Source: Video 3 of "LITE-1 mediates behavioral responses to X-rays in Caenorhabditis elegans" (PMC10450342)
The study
The authors expose individual C. elegans worms of several strains to X-rays, film their behavior, and test whether the worm's UV-photoreceptor proteins, LITE-1 and GUR-3, play a role in any response.

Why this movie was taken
It is part of a strain comparison. The targeted worm is a crawling adult hermaphrodite of the lite-1(ce314) X strain, which has a loss-of-function mutation in LITE-1. It is filmed before, during and after focused X-ray stimulation at 1 Gy/s, on an agar plate with a bacterial lawn. Single panel, white LED back lighting, no fluorescent marker. A red circle marks the beam location (about 0.85 mm across); it is not visible in the first or last frame. The protocol is 30 s baseline, a 10 s pulse and 10 s afterward, and the stage could be moved to recenter the worm before the pulse. No clock or scale bar is seen in the two frames checked, and whether the clip covers the full protocol is not stated. Other worms are in view; which adult is targeted is not labeled there.

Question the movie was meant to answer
Does the movement of the targeted lite-1 mutant worm change when the X-ray beam is on, and if so, how and when?

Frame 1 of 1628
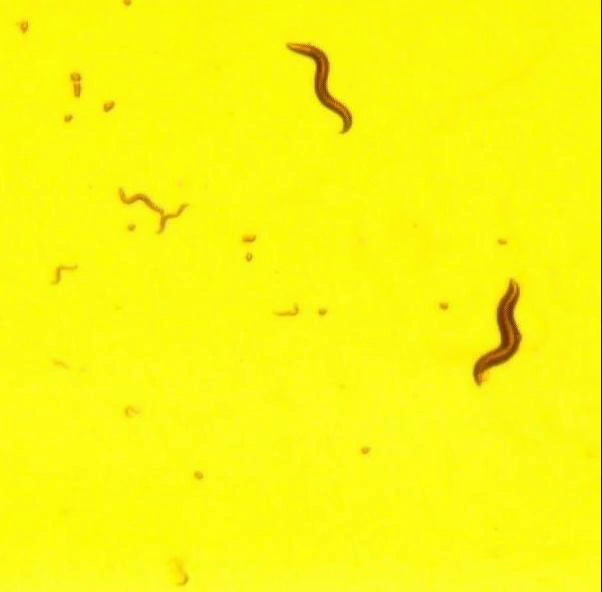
Two adult *C. elegans* are on the bacterial lawn among what are probably their offspring: slender young larvae and small oval bodies that look like eggs. In adults, light-absorbing intestine makes the body dark in transmitted light. A worm crawls by passing dorsoventral bends along its body: motor neurons excite muscle on one side while GABA neurons relax the other, and command interneurons select forward or reverse. In wild-type worms, other work shows that UV or blue light acts through LITE-1, a gustatory-receptor-like protein in sensory neurons such as ASJ and ASH, to drive avoidance; GUR-3, in I2 and other neurons, contributes to light and hydrogen peroxide responses, including inhibition of feeding.

The lite-1(ce314) worms lack working LITE-1 but should still have GUR-3. The experiment asks whether X-rays, directly or through products such as peroxide, can still change their locomotion. An intact response would point to other sensors; a lost one would implicate LITE-1.

No beam marker is visible, so this is presumably baseline. Both adults hold smooth S-shaped bends of opposite curvature along the body, the posture of crawling worms with working motor circuits and muscle. One still cannot show their speed or direction, nor which adult will be targeted.

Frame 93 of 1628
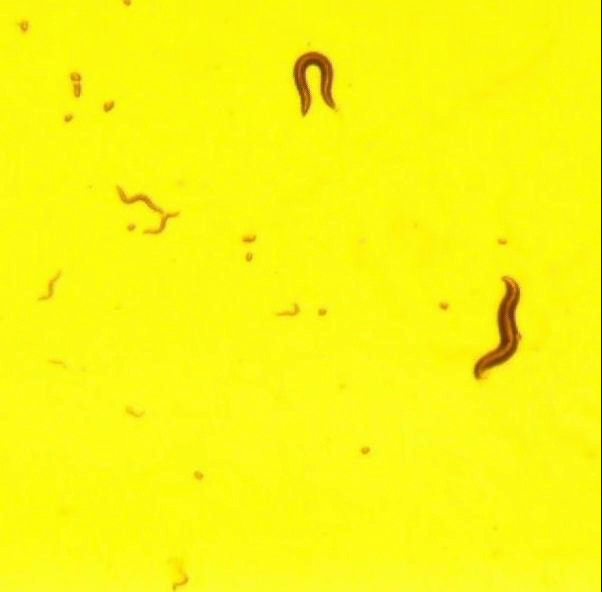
The upper adult reorients on its own, using the motor program that wild-type worms use to change heading. It first backs up briefly: its leading end withdraws and the opposite end extends. That leading end then swings into a deep bend, and the body follows around it, leaving an inverted U while the other end is drawn in. The sequence matches a short reversal followed by an omega-like turn, so the leading end is probably the head. In other work, AVA command neurons drive backing, and head and neck motor neurons such as SMD and RIV shape the deep bend.

No beam marker is visible, so this turn appears to be spontaneous. One similar turn during the pulse would therefore not demonstrate an X-ray response.

The other adult barely travels and bends mainly one tip, probably a head movement while dwelling on food. Several larvae flex or shift slightly.

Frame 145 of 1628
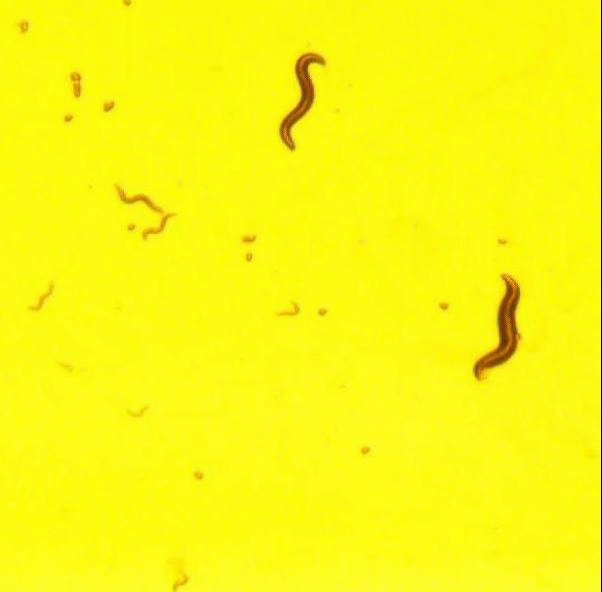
The upper adult completes its turn and crawls forward, with its probable head leading away from the bend. The body slides through a bend that stays almost fixed on the plate, while the trailing limb is drawn up and around it, so relative to the worm the bend passes toward the tail. This is how nematodes crawl on agar: the bent body pushes sideways against the surface with little slip. Late in the interval the leading tip curls the opposite way, starting the next bend and restoring the S posture.

In other work, AVB and B-type motor neurons drive forward crawling, and stretch feedback passes each bend backward. The head leading out supports the earlier reading of an omega-like turn. The worm advances steadily by roughly a third of its body length, so the mutant has robust baseline locomotion.

The other adult still dwells, with only slight tip movement; a few larvae creep or flex. No beam marker is visible.

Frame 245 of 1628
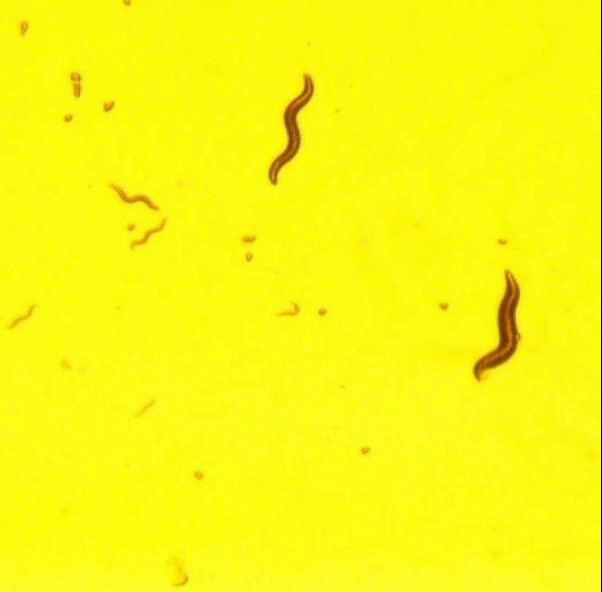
The upper adult keeps up the forward run after its turn, and its motor circuit passes bends down the body at an ordinary, unhurried rhythm. Its probable head swings to one side, pauses in forward progress, then swings back and pushes on. Meanwhile the tail unhooks from the old bend and follows the body's track, while the bend near mid-body stays almost fixed on the plate and ends up close to the tail. The whole animal gains about another third of a body length with no reversal. In other work, head motor neurons such as SMD and RMD shape these side-to-side swings, which steer as well as start each new body bend.

The other adult remains in place, making only small movements at one tip, which fits dwelling on food. One larva crawls roughly its own length and another draws away from its neighbour.

No beam marker is visible, so this run adds to the baseline: without LITE-1, sustained forward crawling and head steering remain intact.

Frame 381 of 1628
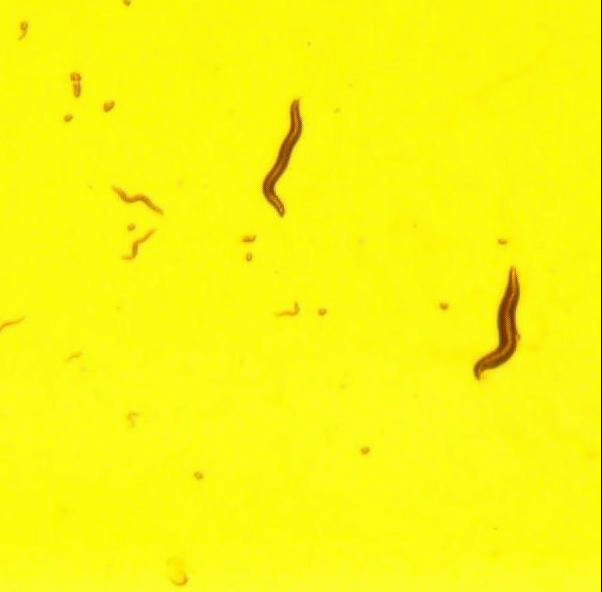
The upper adult is slowing its forward run while still steering with its head, a shift toward the slow, exploratory crawling that worms often show on food. Its probable head, the blunter end, sweeps to one side, swings back across and hooks sharply the other way before extending again. The tapered tail follows, but most of its travel comes early. The whole body gains only about a quarter of its length, less than in the previous, shorter interval. The new neck bend persists as the head extends, so the undulation is still being generated without a reversal.

In other work, bacterial cues slow crawling partly through dopamine and serotonin signalling, which may explain this pace; ordinary variation could too. With no beam marker visible, slowing alone would be weak evidence for an X-ray response later.

The other adult dwells, slightly straightening one tip, while several larvae crawl or flex nearby.

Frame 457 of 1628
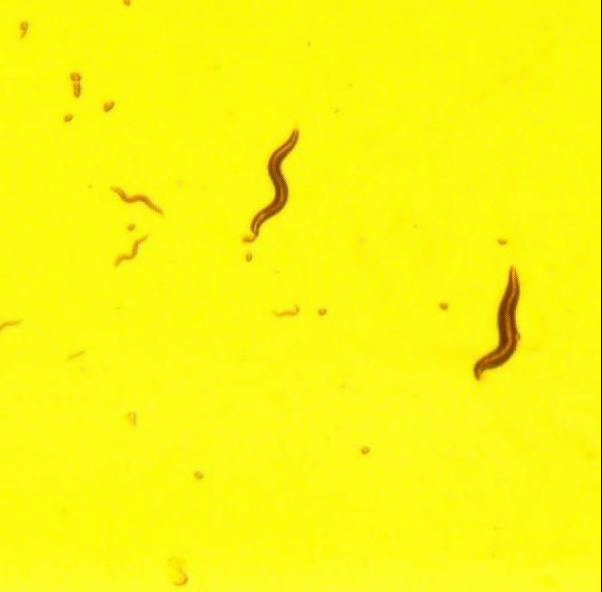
The upper adult recovers its forward pace after the slow phase. In the first third of the interval its tail stays put while its probable head swings out of the hook, straightens and crosses to the other side. The whole body then pushes forward, with the tail drawn steadily along the track, and gains about a quarter of a body length in little over half the frames of the previous interval. So the earlier slowing was probably a brief pause in thrust during head steering rather than a lasting switch to slow crawling.

The new neck bend grows into a full mid-body bend, restoring the S posture. The bend behind it drifts slightly tailward on the plate, so some of the wave slips instead of propelling the animal. The head tip ends up beside a small oval body, without withdrawing.

The other adult stays essentially still; a nearby larva creeps and flexes. Still no beam marker: baseline speed fluctuates by itself.

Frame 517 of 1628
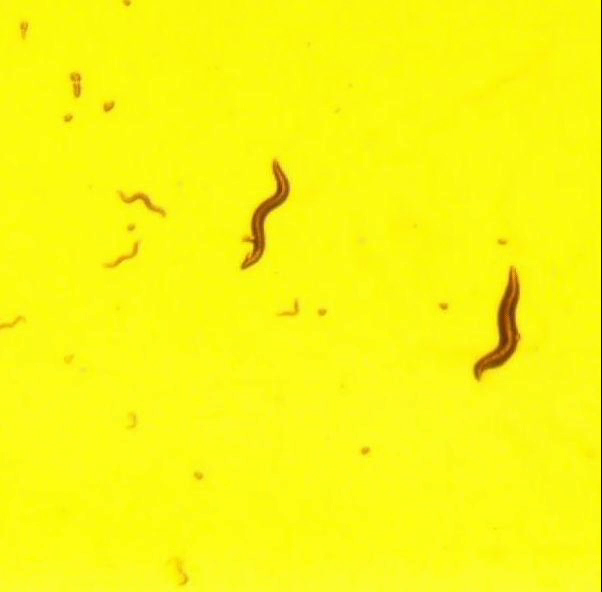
The upper adult keeps crawling forward at a steady pace, and its body now grips the surface well. It gains about a quarter of a body length, and the bend that was at mid-body stays almost fixed on the plate while the animal slides through it, ending up near the tail. The slip seen in the last interval has therefore largely gone.

The head meets two small bodies, probably an egg and a larva or second egg, without starting a reversal. It swings away from the first, pushes past it, then curls back around the second before extending again. In other work, nose touch sensed by ASH, FLP and OLQ neurons can trigger backing. Here the contact may have been too light or glancing, so this does not test touch sensitivity.

The other adult stays in place; nearby larvae creep and flex. Without a beam marker, this remains apparent baseline: a sustained forward run with active head steering.

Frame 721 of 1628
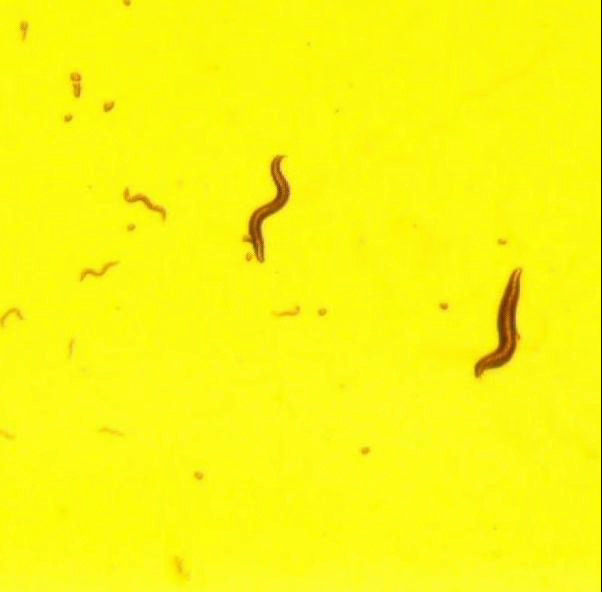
The upper adult ends its forward run and reverses, switching motor programs without any visible beam. Its head first curls round the small oval body and extends beyond it while the tail follows. Travel then almost stops before both ends move back the other way, tail leading, by about a quarter of a body length. The head withdraws past the oval body, which stays in place and is therefore probably an egg, and the body bends largely retrace their earlier track on the agar. A fresh curl at the tail tip suggests that bends now start there and pass headward.

In other work, such a switch means the AVA command neurons, driving A-type motor neurons, have prevailed over the AVB forward circuit. The head had already passed the egg before the pause, so its first contact probably did not trigger the reversal.

The other adult dwells while a few larvae crawl. This baseline reversal means that backing during a pulse would also need careful timing to count as an X-ray response.

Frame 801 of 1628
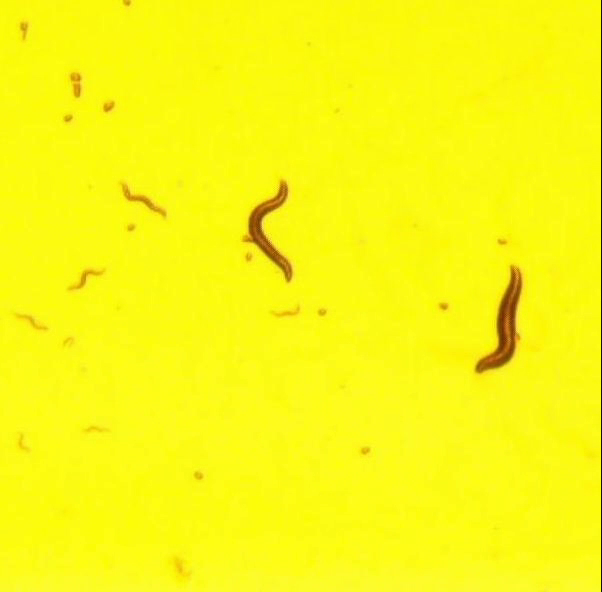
The upper adult ends its reversal and crawls forward again on a new heading, so this was a short backing episode used to reorient. Its probable head swings away from the egg first, while the tail hardly moves. The tail's fresh curl then relaxes, and the tail is drawn steadily headward by roughly a fifth of a body length. The bend just behind the head deepens but stays almost fixed on the plate as the body slides through it, so grip is good. Late on, the head tip curls the opposite way, starting the next bend.

In other work, short reversals tend to end in shallow turns and longer ones in omega turns, as AVB and B-type motor neurons regain control. The shallow head swing here fits that pattern.

The other adult moves only slightly at its tips, late in the interval, while several larvae crawl. No beam marker is visible: without LITE-1, the worm can still enter and leave reversals spontaneously.

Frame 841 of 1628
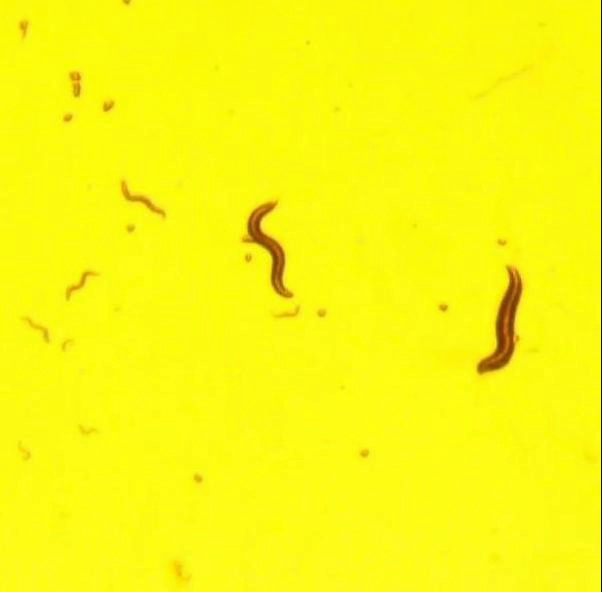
The upper adult settles back into forward crawling after its reversal and picks up speed. It gains about a fifth of a body length in half as many frames as the previous interval, when it was still switching direction. The tail follows steadily around the old bend, which stays nearly fixed on the plate and now lies in the rear half of the body. The head sweeps to one side as it advances, and behind it the nearly straight front half rounds into a new bend. The tip then curls the other way, rebuilding the S posture.

This head-first sequence of alternating bends supports the forward reading, probably with the AVB and B-type circuit back in control. The head ends just short of a small larva, with no clear contact.

The other adult dwells, flexing only its tips slightly; a few larvae flex or creep. With no beam marker visible, this still appears to be baseline, showing that pace rises as a worm leaves a reversal without any X-ray stimulus.

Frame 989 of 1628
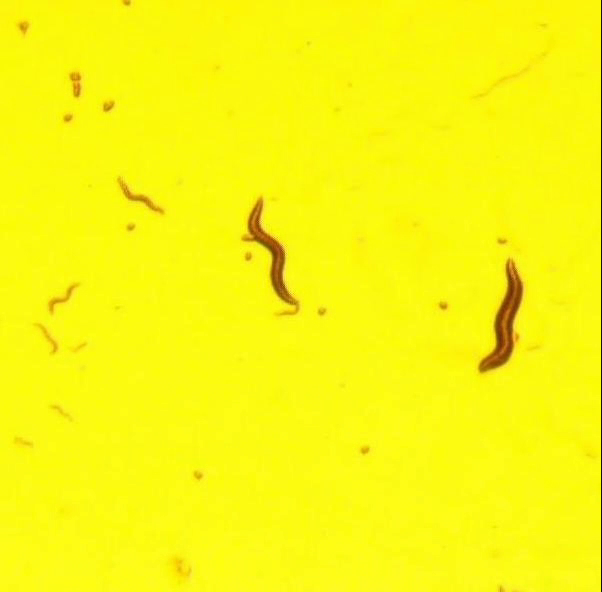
The upper adult stalls its forward run as its head reaches the small larva, and goes over to head movement with little travel. It is already slowing when the head tip pushes up to the larva, meeting or nearly meeting it about a quarter of the way through the interval. The body then slips back by about 3% of its length, and the mid-body bends stay almost fixed on the plate while the head swings to one side and returns. The tail's hook relaxes early and straightens, but the tail is hardly drawn along, so this change of shape yields little thrust. In about the last half second the head extends again onto the larva's tip and the body starts to edge forward.

During the stall the head motor neurons are probably still cycling while neither the forward nor the reverse command circuit dominates. Light nose touch could have prompted the stall, since it coincides with the first approach to the larva, but a spontaneous pause on food fits as well.

The other adult extends one tip but stays in place, while several larvae crawl or uncurl. No beam marker is visible, so slowing or stopping during a pulse would need comparison with pauses like this one, as would renewed crawling.

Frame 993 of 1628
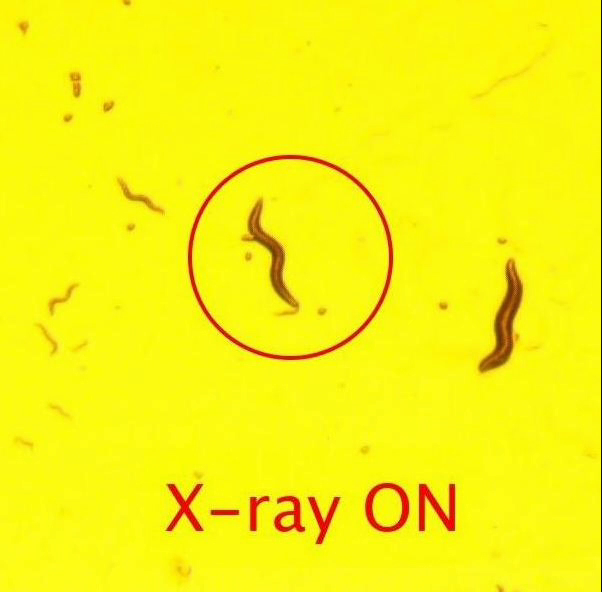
The X-ray pulse begins as the upper adult is just leaving its pause: it has been edging forward for about half a second, and the beam brings no visible change in these first few frames. This adult is now clearly the target, because the beam marker surrounds it from head to tail. The marker is about 1.7 body lengths across, wider than the stated 0.85 mm if this adult has the usual length of about 1 mm, so exposure of the mid-body is surer than exposure of head and tail tips. If the pulse lasts 10 s, these frames span only about a tenth of a second.

X-rays ionise water almost at once, but a behavioural response also needs sensory transduction, signalling through command neurons and muscle contraction, which probably take longer than this. The absence of change so far therefore cannot show whether GUR-3, peroxide sensing or another pathway substitutes for LITE-1.

Both the pause and the renewed creep began before the beam, so neither is an X-ray effect; a marked speeding up or backing would be more informative. The small larva touching the probable head could also prompt backing. The other adult, outside the beam and still dwelling, offers a limited comparison.

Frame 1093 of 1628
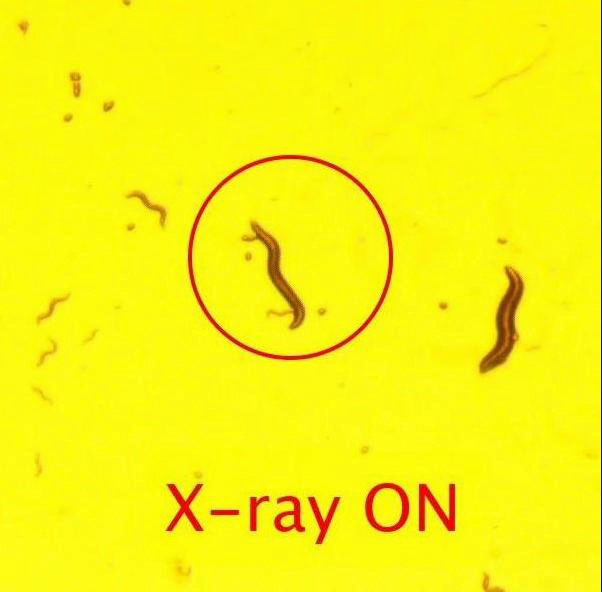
The targeted worm keeps up slow forward crawling under the beam, without reversing. Its probable head curls over the small larva, swings down and across to the other side, then hooks back past the larva, which starts to flex as the head passes. The tail is drawn along behind, and the animal gains about a fifth of a body length. The mid-body bend stays nearly fixed on the plate as the body slides through it, so head steering, wave propagation and grip all continue in the beam.

If the pulse lasts 10 s, about 3 s of exposure have passed. In a companion film of this study, a wild-type worm was only starting to move off at this stage, while a gur-3 mutant moved within the first second. Here the pace falls within the baseline range, on its slow side, so there is no clear avoidance so far. That would fit a need for LITE-1, but one worm cannot show it. The forward creep had already resumed before the beam came on, so the beam did not start it, though it could still have altered its pace slightly.

Outside the beam, the other adult bends one tip late, and several larvae crawl or flex.

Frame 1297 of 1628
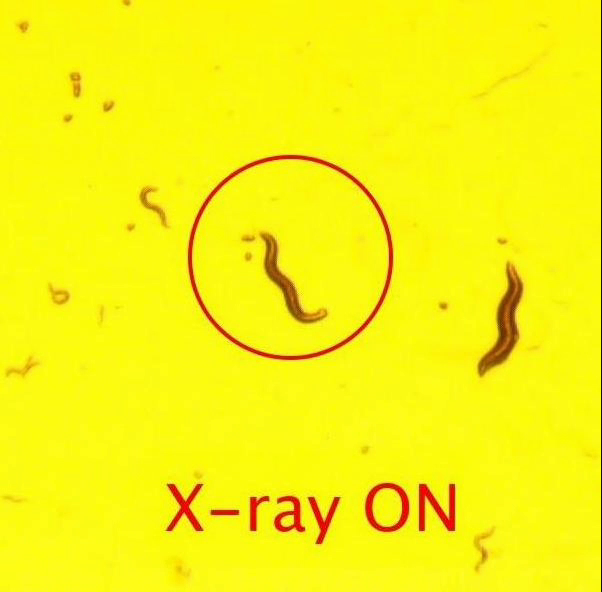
The targeted worm backs up briefly during the pulse, then turns onto a new forward heading, but does not flee. It first creeps forward a little and then stalls for about 2 s with its probable head bent toward the small larva, which gradually slips against or beneath it. Both ends then shift back tail-first by roughly 15% of a body length within about a second. Forward movement soon returns: the tail is drawn along again while the head straightens, swings to the opposite side and curls onto the egg. Net gain is only about a tenth of a body length.

If the pulse lasts 10 s, backing started about 7 s after onset, late for the fast light avoidance described in wild type. A slow effect through GUR-3 or peroxide remains possible. However, backing is shorter than in the last baseline reversal and otherwise resembles it, and the last of the larva disappears at the adult's head just as backing starts, so touch could have triggered it. The larva is not seen again where it lay once the head withdraws, so it has probably moved off or is under the adult.

Outside the beam, the other adult dwells while larvae crawl and coil. No clear X-ray response has emerged.

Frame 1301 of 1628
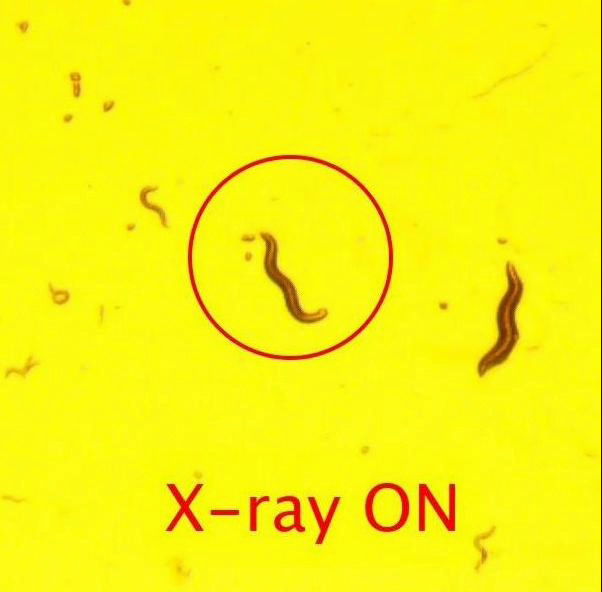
The targeted worm does not visibly change over these few frames. It holds the same S posture, with its probable head still hooked and its tapered tail in place, and the bends between them do not move along the body. If the pulse lasts 10 s, only about a tenth of a second passes, a small part of one crawling cycle, so this stillness does not show a pause or a loss of muscle activity.

The blunt, hooked end is paler than the rest of the body. That fits a head, where the clearer pharynx lies in front of the light-absorbing intestine, and so supports the earlier head-tail reading.

The beam is at the very end of its pulse, about 10 s after onset by this reckoning. No late escape has begun in this lite-1 mutant, but the interval is too short to exclude a slow response through GUR-3 or peroxide. The unexposed adult and the larvae are equally still.

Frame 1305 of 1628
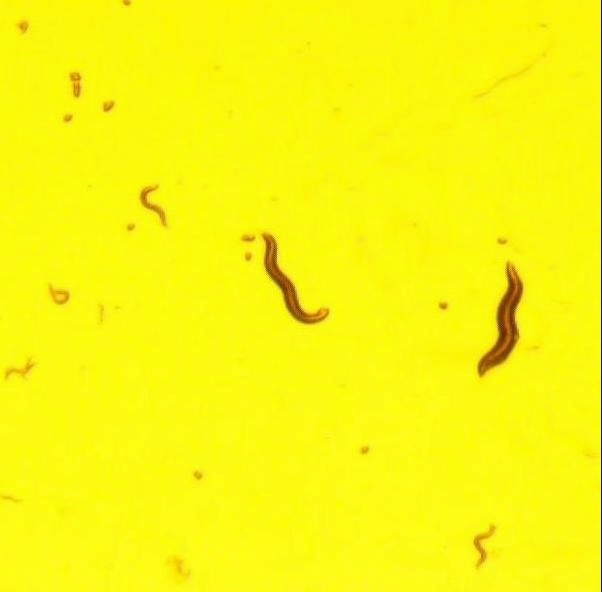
The X-ray pulse ends with the targeted worm still in its forward-crawling posture, and switching off the beam brings no immediate change. Its probable head stays hooked, the S bends persist, and any advance is too small to separate from flicker. This is only about a tenth of a second, too short to test an off-response.

The marker was present for about 310 of 1628 frames, which matches the 10 s pulse in a roughly 50 s protocol. The dose would then be about 10 Gy. In other work, crawling of adult worms fell significantly only at kilogray doses (PMC8467272), so acute paralysis would be unexpected.

Over the pulse, this lite-1 mutant crawled slowly, stalled, backed briefly once and resumed, all within its baseline repertoire. Radicals vanish almost at once. Any peroxide could outlast the beam, but 500 Gy of gamma rays makes only about 35 µM (PMC8467272), so 10 Gy should make less than 1 µM, and the GUR-3-bearing I2 neurons mostly ignored even 10 µM (PMC9521893). A delayed response by that route is therefore unlikely, though not excluded.

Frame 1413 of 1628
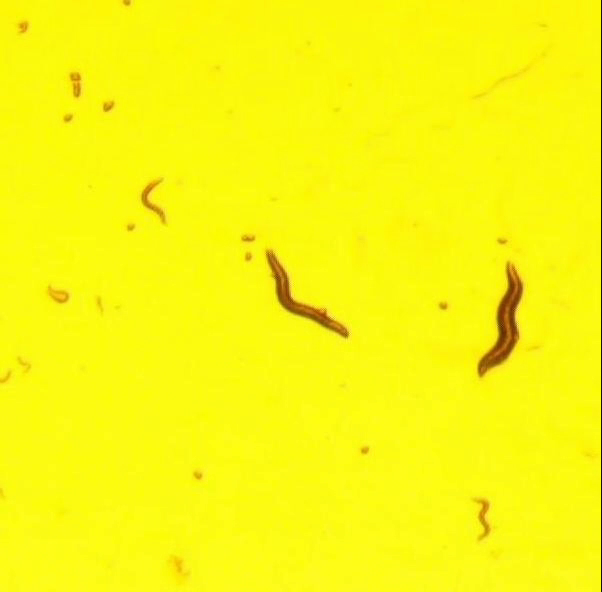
The targeted worm keeps crawling forward slowly after the beam ends, with no reversal and no rebound of speed. Its probable head unhooks from around the egg, swings to the opposite side, then makes a smaller swing back and forth as it extends. The egg stays where it was and now lies against the worm's side. The tail is drawn along mostly early, and the animal gains only about 15% of a body length. Its main bend shifts tailward on the plate as the front half straightens, so part of the wave slips instead of producing thrust.

If the clip spans the protocol, about 3 s have passed since the pulse. The pace resembles that under the beam and is below most baseline runs, but baseline also included stalls, so lingering on food or a weak after-effect could each explain it. No delayed escape through GUR-3 or peroxide is apparent.

The unexposed adult stays put, while several larvae crawl, flex or uncoil.

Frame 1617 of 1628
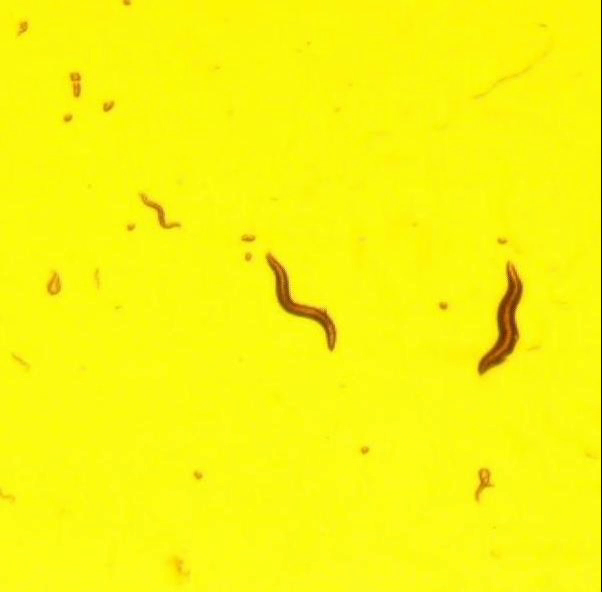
The targeted worm creeps forward, stalls and then makes a short spontaneous-looking reversal, ending almost where it began. Its probable head bends to one side, swings back and bends again, while the tail advances only about 15% of a body length. Both ends then shift tail-first by a similar amount within about 40 frames, and the head swings across into a bend on the opposite side, as if starting a new heading. The egg against its flank stays put. In other work, such backing followed by a head swing reflects AVA circuits briefly overriding forward drive, then yielding to it.

If the pulse lasted 10 s, backing came about 8 s after the beam ended. A slow peroxide or GUR-3 effect is possible, but similar reversals occurred at baseline.

The unexposed adult still dwells; two larvae coil and another starts crawling. Across the movie, this lite-1 mutant shows no clear, time-locked X-ray avoidance and never leaves the beam. In companion films the wild-type and gur-3 worms crawl out before their pulses end, and the gur-3 lite-1 double mutant stays. That fits a role for LITE-1, but establishing it needs repeats.

